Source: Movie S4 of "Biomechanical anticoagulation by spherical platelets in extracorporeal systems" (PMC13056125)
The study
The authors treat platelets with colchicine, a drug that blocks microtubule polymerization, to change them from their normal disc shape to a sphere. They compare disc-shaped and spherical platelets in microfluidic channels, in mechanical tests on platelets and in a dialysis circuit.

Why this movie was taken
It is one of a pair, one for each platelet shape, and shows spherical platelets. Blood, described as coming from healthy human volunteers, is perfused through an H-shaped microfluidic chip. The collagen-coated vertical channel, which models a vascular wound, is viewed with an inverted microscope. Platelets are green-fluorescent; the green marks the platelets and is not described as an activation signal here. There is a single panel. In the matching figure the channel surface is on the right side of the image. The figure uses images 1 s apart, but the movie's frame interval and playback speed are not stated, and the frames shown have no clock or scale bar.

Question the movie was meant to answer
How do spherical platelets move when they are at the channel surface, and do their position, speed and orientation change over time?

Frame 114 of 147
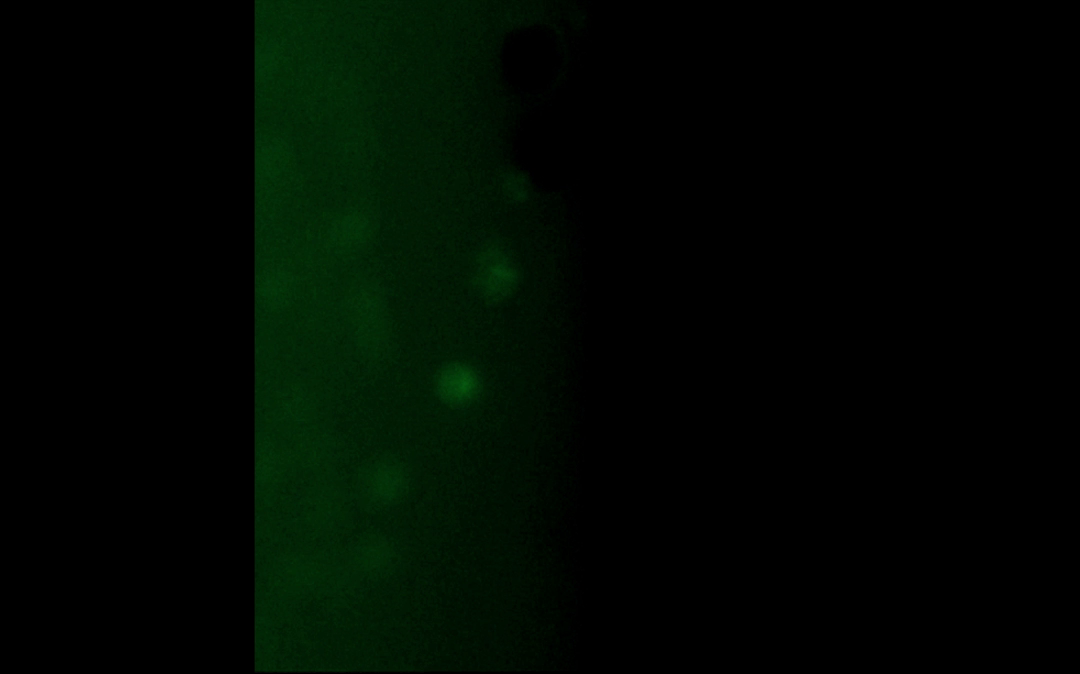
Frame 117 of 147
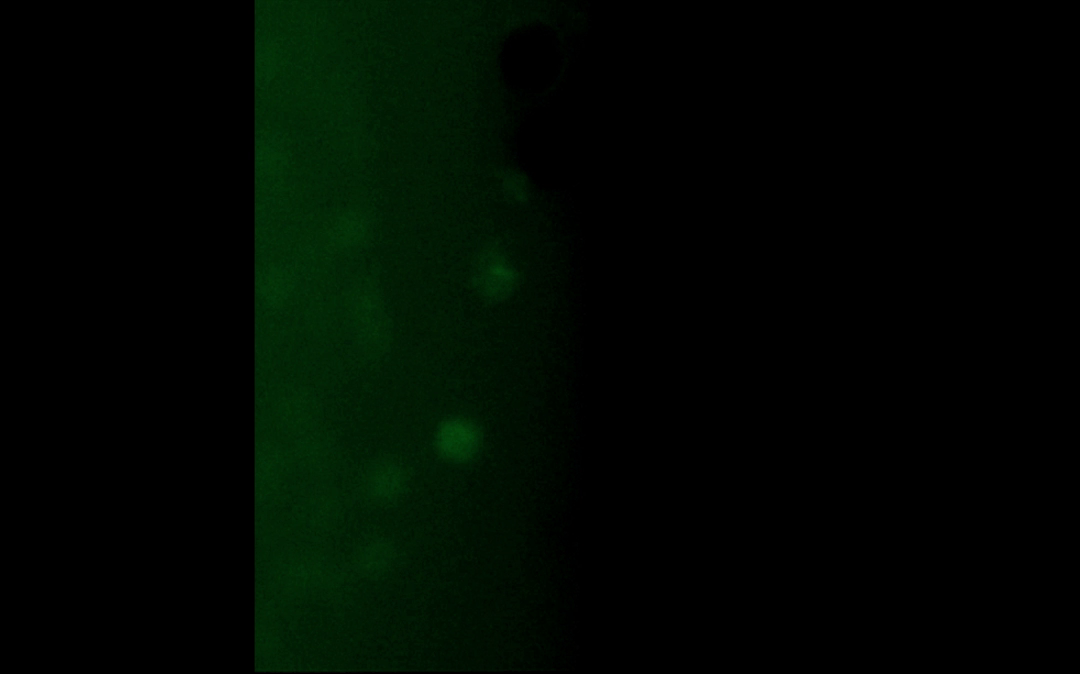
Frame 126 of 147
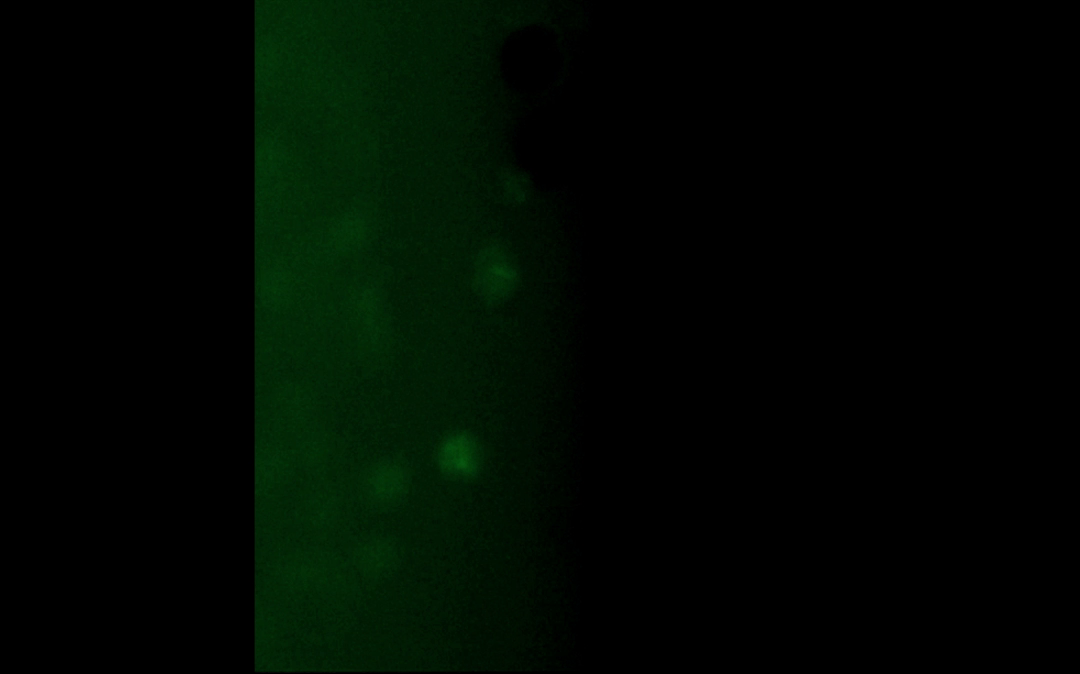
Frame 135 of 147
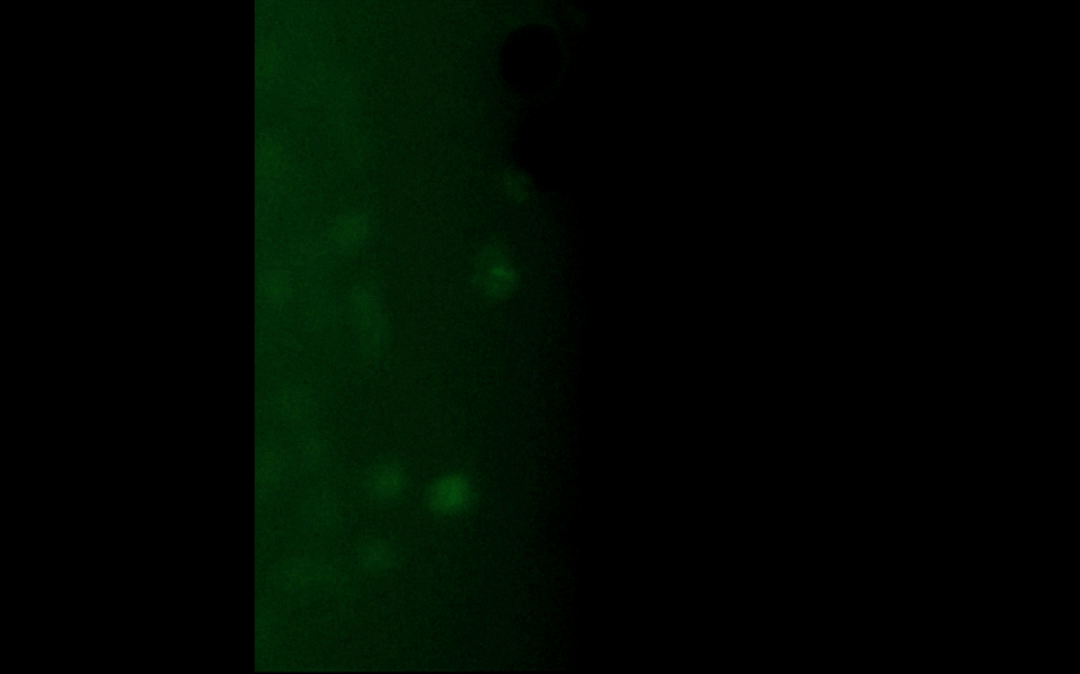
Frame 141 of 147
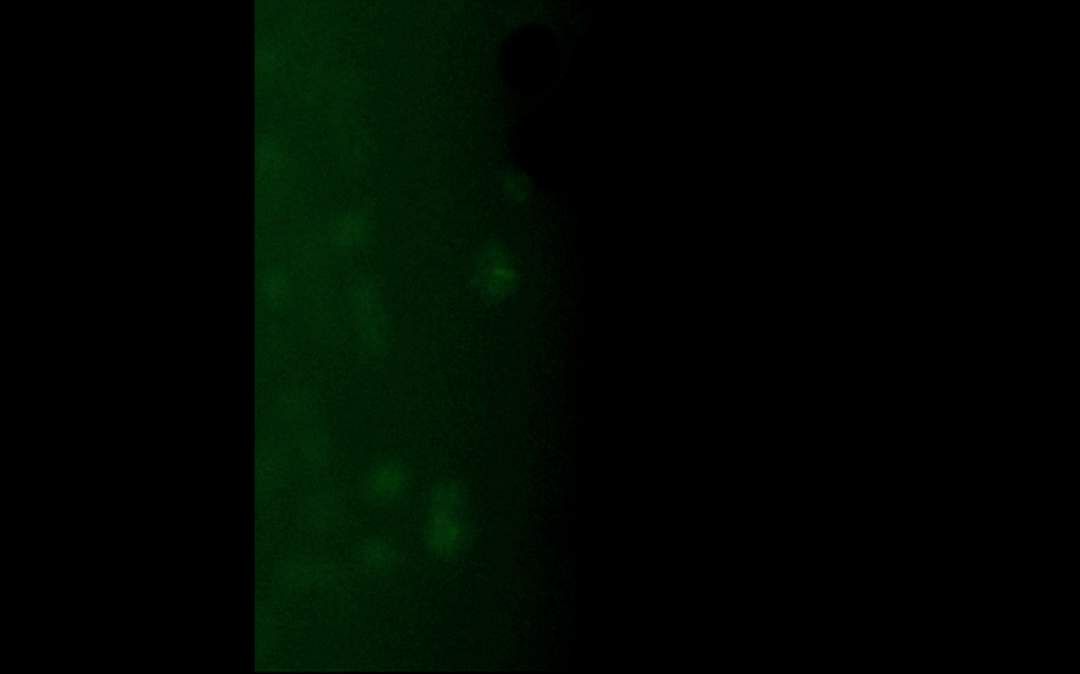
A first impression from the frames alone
Two exposures catch the cell in two places, revealing hops shorter than one exposure. Frame 141 shows two dim lobes along the flow, followed at 142 by one intact round cell. The earlier notes record the same at 115 with independent image noise. Smooth travel would give an even smear; two lobes mean dwell, fast transit and slower motion or dwell. Inference: abrupt release and recapture or slowing, rather than uneven flow. The lobe brightness ratio is a hidden clock that could give sub-exposure dwell times even from this slow movie.

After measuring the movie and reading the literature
Platelet seen mid-hop within one recorded picture
In two of 65 distinct pictures, one rounded platelet is smeared into two dim blobs along the flow, as expected if it lingered, crossed a gap faster and lingered again during one exposure; the authors' own plot already shows its stop-and-go motion.

What cannot be tested comes first: exposure time, camera mode, local flow and adhesive bonds are unknown, so no duration or cause is proved. The evidence is two events in one cell.

The movie follows a colchicine-rounded platelet along a collagen-coated wall. Its 147 frames hold 65 distinct images. In two of them, frames 115-116 and frame 141, the platelet is a dim two-lobed streak. Its axis ratio is 1.75 and 1.63, against at most 1.16 in the other 63. None of those 63 shows as deep a dip along the flow in three of four band widths; one does in the narrowest, from cell texture. The anchored neighbour is unchanged, so the camera did not shake. Noise rules out averaging of neighbouring shown frames: synthetic averages lose about 30% of the noise, the real images lose none. Summing of unseen sub-frames remains possible. Total light is near that of one cell, though 115 is 6-13% below its flanking images.

The lobes lie near the positions before and after. None of 2,000 simulated steady smears per image dipped as far. The middle third of the path holds about a tenth of the light in one fit and 14-22% in another, where steady travel predicts a third. Not every measurement agreed. Two point stops without transit fitted poorly, transit took over half of the light in a combined fit, and the upstream stop in 141 was then almost absent. A first smoothed fit of 141 pointed the other way. It had stretched the path beyond the cell's next position; with fixed ends it agreed. So uneven travel is supported, more firmly for 115 than for 141. 'Abrupt' release and recapture is not shown, and the brightness clock is rough.

Only two of seven large displacements left a double image, so exposures may not span the interval between images.

The behaviour is ordinary in kind. SI Fig. S1I, drawn from this movie, already plots the plateaus and jumps that contain both images, while the text speaks of gradual acceleration. Fig. 2D shows only single round cells. Brief GPIb-VWF bonds that slow or hold platelets are known (PMC5021522). Transient adhesion is therefore a reasonable inference, but uneven flow or contact with faint neighbours is untested. No other movie provided a repeat: S3 was not quantified and S2 is unsuitable.

What remains is a small analysis point: two blurred pictures record uneven travel within an exposure. Raw frames or high-speed imaging would decide its value.

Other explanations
1) Blending or interpolation of shown frames: about 3%. Against: noise SD and correlation, with synthetic blends as positive control.

2) Recorder summing unseen sub-frames in every image: about 10%. Cannot be tested without raw data. The positions would still be real but the dwell would be exaggerated.

3) Two cells: about 2%. Against: total light near one cell; one round cell before and after.

4) Camera shake: under 1%. The anchored cell is unchanged.

5) Steady travel of a patchy, rotating cell: about 7% for 115, about 17% for 141. Against: 0 of 2,000 simulations each, a check. For: one of 63 sharp images has an equal dip in the narrowest band, from texture; a check for 141.

6) Uneven flow, or brushing faint neighbouring cells, as the cause of the speed change: about 25%. This is a rival to adhesion, not to the blur itself. Not tested: the anchored cell cannot report flow, and faint cells lie beside the path near 141.

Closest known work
Nearest: PMC13056125 (source, opened). Same cell, same hops, plotted in SI Fig. S1I. Left as new: only the reading of two blurred pictures as within-exposure uneven travel.

PMC5021522 (keyword passages opened): platelet translocation on VWF as free movement with brief GPIb-VWF bonds that slow or hold the cell. Same logic of hold and release; force probe, not rounded platelets, no blur reading.
PMC4284388 (review, keyword passages opened): shear-dependent platelet shape, including spherical forms, in translocation. No sub-exposure dwell.
PMC7013535 and PMC7488753, keyword passages only: rolling models and VWF rolling; no pauses in what was returned.
PMC7462301 and PMC13119698 (search listing only, a check, not opened): motion-blur parameters from a single image. Same general principle, not cells.

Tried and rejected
Blending of shown frames: rejected with synthetic blends as control.
Camera shake: rejected with the anchored cell.
Instantaneous hop between two points: rejected; dwell plus transit fits better in both images.
A check fit for 141: opposite to the claim. Rerun with path ends fixed at 490 and 546 it supports uneven travel at all four window widths; kept as evidence of sensitivity to the ends.
Brightness ratio as a clock: rejected as a precise measure; shares differ between fits.
Discoid control in S3: crowded, not quantified. Flow around the cell: not measurable here.
Eight literature searches listed no report of two-lobed single-exposure images of rolling platelets.

